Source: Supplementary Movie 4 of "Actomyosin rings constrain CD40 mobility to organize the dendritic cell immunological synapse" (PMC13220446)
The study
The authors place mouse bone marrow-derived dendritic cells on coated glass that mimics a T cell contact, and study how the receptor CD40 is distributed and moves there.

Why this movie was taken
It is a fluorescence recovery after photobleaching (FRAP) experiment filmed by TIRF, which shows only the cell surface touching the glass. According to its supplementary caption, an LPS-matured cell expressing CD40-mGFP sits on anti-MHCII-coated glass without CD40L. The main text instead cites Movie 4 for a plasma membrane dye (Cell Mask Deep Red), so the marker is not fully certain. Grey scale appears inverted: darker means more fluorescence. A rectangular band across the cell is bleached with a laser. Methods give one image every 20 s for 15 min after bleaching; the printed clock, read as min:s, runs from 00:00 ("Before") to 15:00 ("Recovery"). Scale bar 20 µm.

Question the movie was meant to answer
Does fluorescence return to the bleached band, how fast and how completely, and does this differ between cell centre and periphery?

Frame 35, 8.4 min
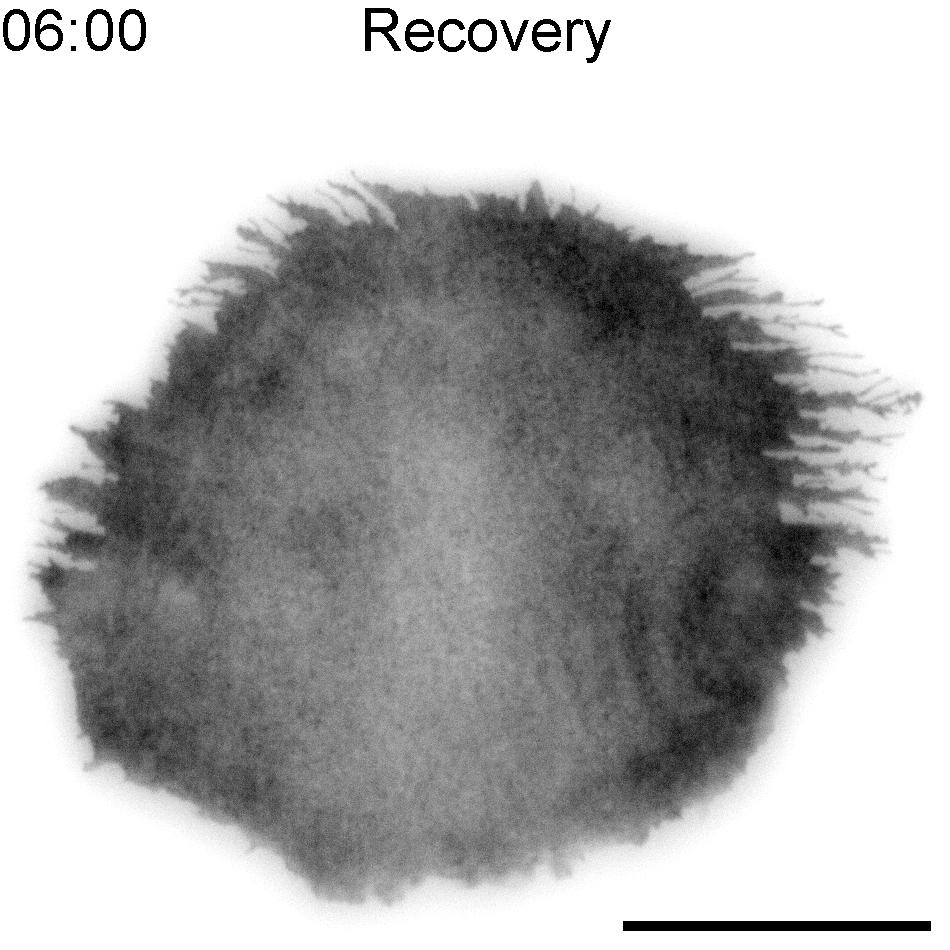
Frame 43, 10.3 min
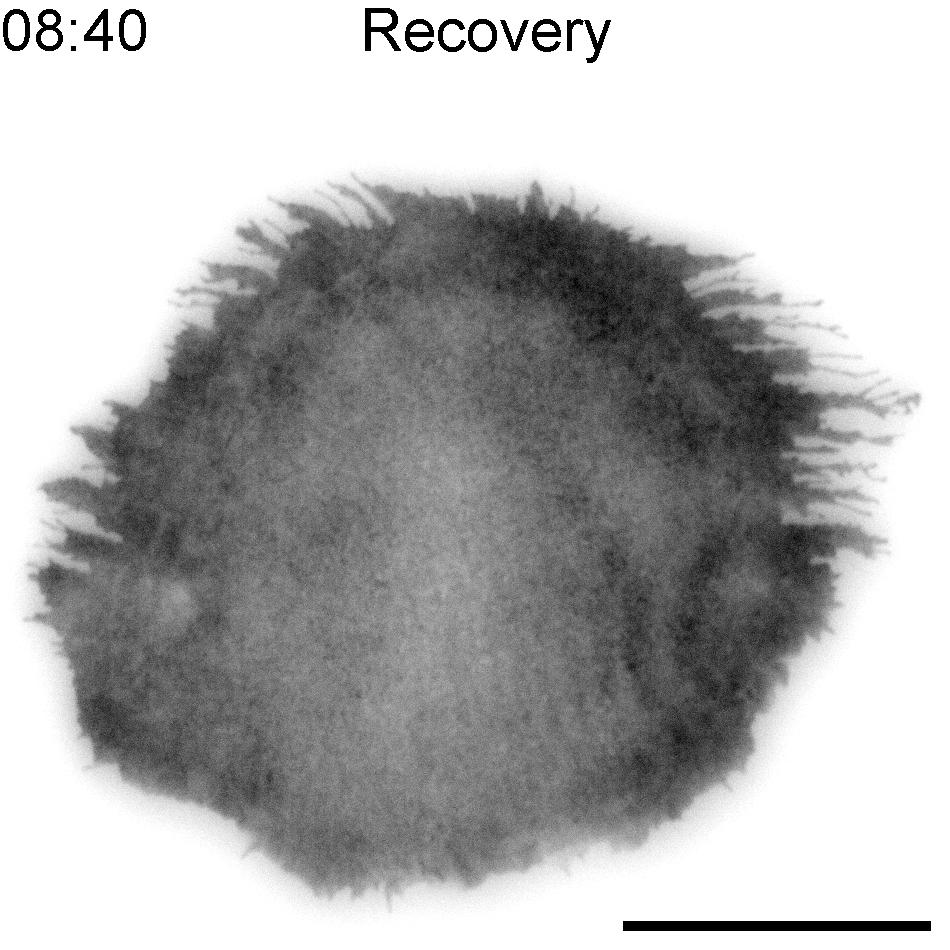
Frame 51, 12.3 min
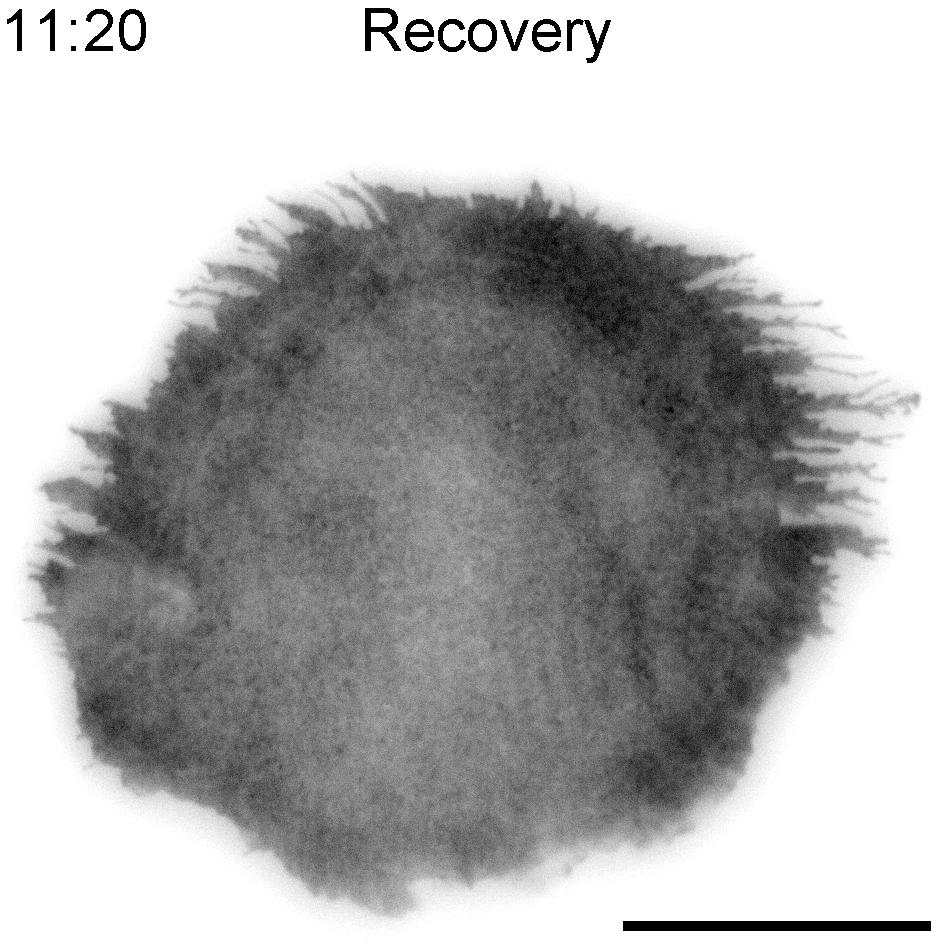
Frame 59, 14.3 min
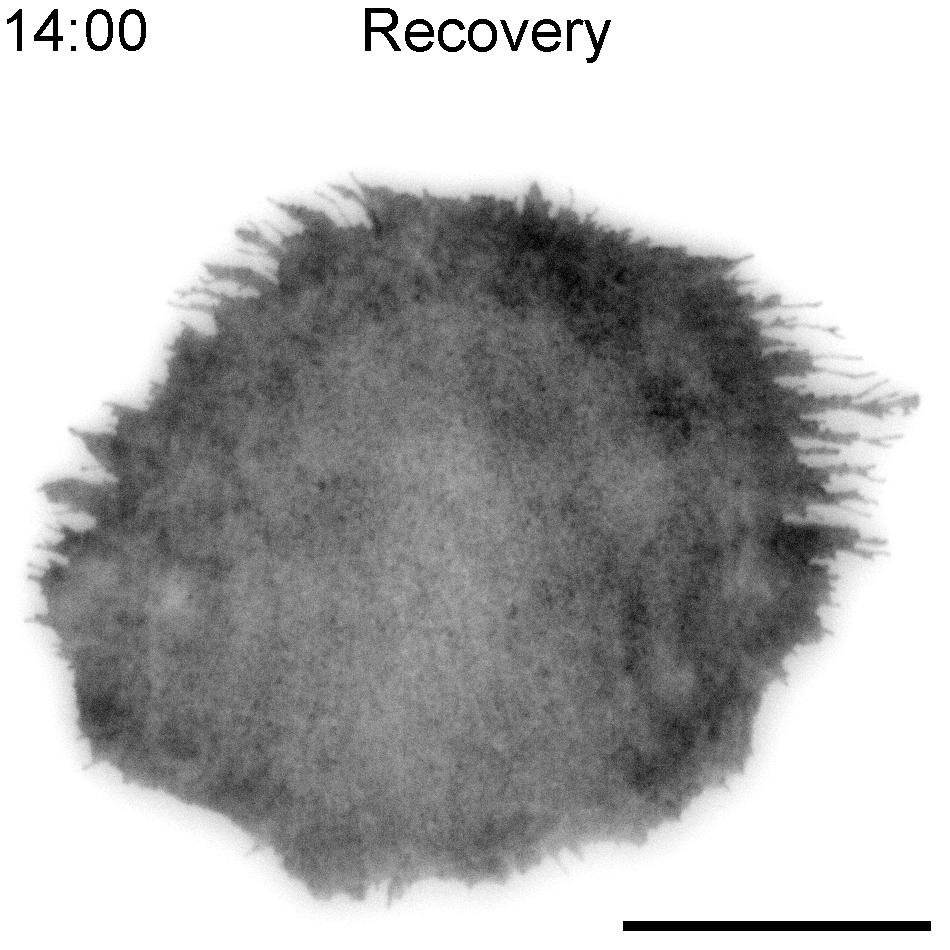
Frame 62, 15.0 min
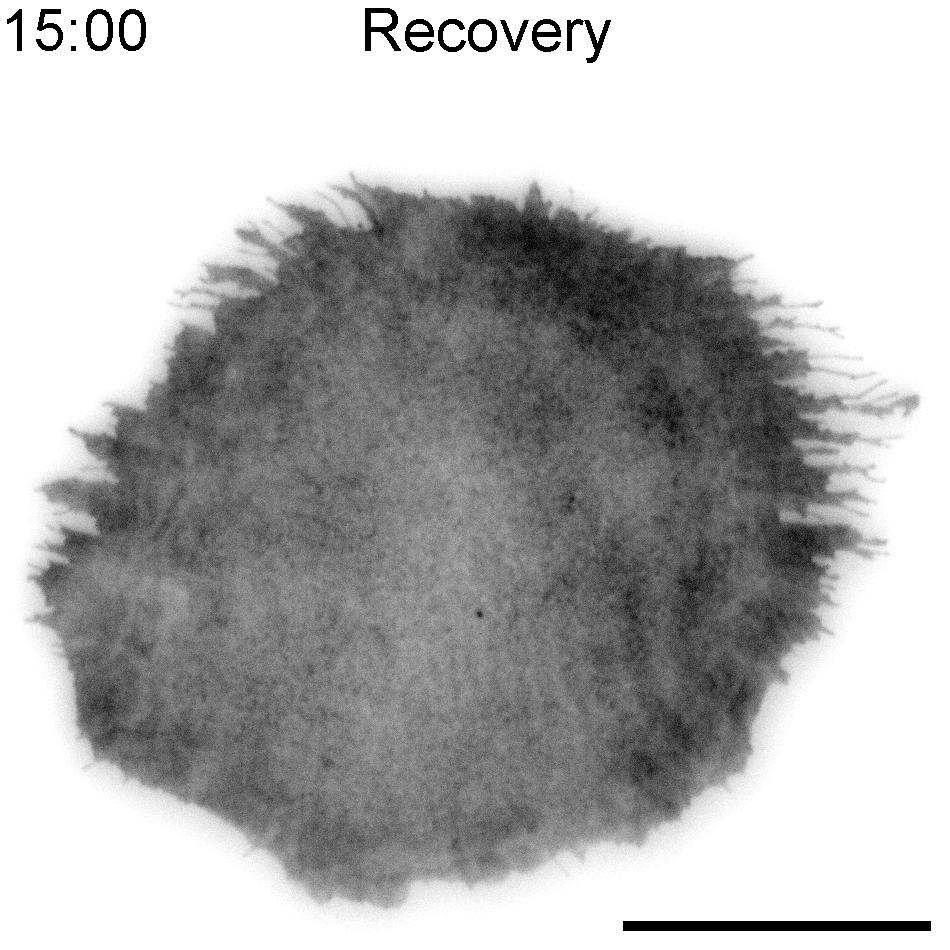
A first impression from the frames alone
A pale streak and a faint ring appear to precede a long-lived patch of compact spots at one site. Seen: a small pale spot or streak is visible around 07:20-08:40 and a faint ring-like outline at 09:00. From 09:40 a dark patch with changing compact spots occupies nearly the same place until 15:00. The notes describe the patch but not this earlier sequence. Inference: membrane may first lift or cup away from the glass and then fold, dock vesicles or gather receptor, as in a closing ventral endocytic pocket or a new adhesion or podosome-like site. The early features are faint, so the order is tentative.

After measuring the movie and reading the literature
Spotty patch was there before its pale streak
In one dendritic cell a faint pale streak deepens beside a receptor-rich patch about three minutes before the patch turns spotty, but the patch was already visible in the first frame, so the streak does not give rise to it.

Against the finding first: the patch that the streak is said to precede is visible in frame 1, and nothing in this movie can test membrane shape, endocytosis or adhesion. Everything below is one site in one cell.

The first reader proposed that a pale streak, then a faint ring, come before a dark patch of compact spots behind the long fibres. The streak is real. It is a 4 µm pale line that deepens at about frame 37 and in frames 39-46 is the fourth strongest of 70-75 pale lines. But a weaker pale band lies there from frame 1.

The ring does not stand out. The site ranks 7th of 191 and 5th of 189 for a pale ring, though 2nd of 187 for a dark one in frame 43. The filter found an injected ring of 12 grey levels and missed one of 8, so a weak ring remains possible.

The patch is 13% above its surround in frame 1, at the 99th percentile of the contact. It sinks to 2-4% in frames 31-33 and returns. Its own signal is then nearly flat while the zone outside dims. Its birth is mostly returning contrast. The streak lies 2.3 µm from its centre.

A late change survives. From frame 46 the patch becomes finely spotted, the largest such rise of 12 sites found over the whole interior, about 30% above the next. This comes about three minutes after the streak deepens, and this site also has the deepest line change among the ten sites listed. That speaks for a link here. Across 38 patches, however, strong line deepening occurred at 3 of 11 brightening sites and 10 of 27 others, so there is no general association. No clear repeat was read in Movies 1 or 3, and Movie 5 cannot test it.

Best reading, inferred: slow fluctuation of membrane height, folding and CD40 density at an old site. Uneven TIRF illumination is a serious rival, since the cell carries standing fringes and such streaks are described (PMC4550233). Membrane topography can imitate clustering (PMC11217499). An endocytic cup is unlikely because the patch came first; a podosome, because the site is old and TLR signalling dissolves podosomes in dendritic cells (PMC4179490).

All five main figures and the CD40 supplement pages were opened; none shows this sequence. A membrane dye, actin and azimuthally averaged TIRF in more cells would decide.

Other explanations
1) Uneven TIRF excitation (fringes, or scatter and shadow from a moving organelle), about 20%. For: standing stripes and arcs in the same cell; described for stationary-beam TIRF in PMC4550233. Against: spots change between frames while fringes near x 660 stay. Not tested: no fluorophore-film image.
2) Docked CD40 vesicles or true receptor clusters in the late phase, about 8%. For: largest texture rise in the cell. Against: 20 s sampling, one site, no membrane marker; persistence only slightly above controls.
3) Closing ventral endocytic cup, about 6%. For: streak deepens 9 frames (3 min) before spot texture, and both are strongest at this site. Against: patch predates streak, centres 2.3 µm apart, no distinctive ring, signal does not fall afterwards.
4) New adhesion or podosome-like site, about 4%. For: spots near a fibre-bearing edge. Against: patch is not new; TLR signalling dissolves podosomes in dendritic cells (PMC4179490); no actin channel.

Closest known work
Nearest: PMC11217499 (opened, passages): membrane topography makes evenly spread membrane molecules look clustered; same ambiguity, different method; no time sequence. Left as new: only one unrepeated order of events at one site.
PMC13220446 (opened, source): central CD40 clusters with ligand; fine nanoclusters without; no such sequence.
PMC4550233 (opened, passages): TIRF fringes, streaks and shadows; same type of artefact.
PMC4361759 (opened, passages): transverse membrane fluctuations of about 67 nm in T cell microvilli by TIRF; same principle, faster and smaller.
PMC4179490 (opened, passages): TLR signalling disassembles dendritic cell podosomes; speaks against rival 4.
PMC6663088 (not opened, abstract beginning in search only): polarised TIRF of membrane curvature at a mast cell synapse; a suitable test.

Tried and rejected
Drift and repeated frames (only the bleach hold). Ring search with injected control: nothing special, blind below about 12 levels. Global fading or display change as sole cause of spots: rejected. My earlier statement that the texture step is twice the largest control was too strong: 60 random discs missed a 1.31 site. My earlier statement that other sites brighten without a streak is replaced by a count. First Movie 3 patch search caught the neighbouring cell, redone.

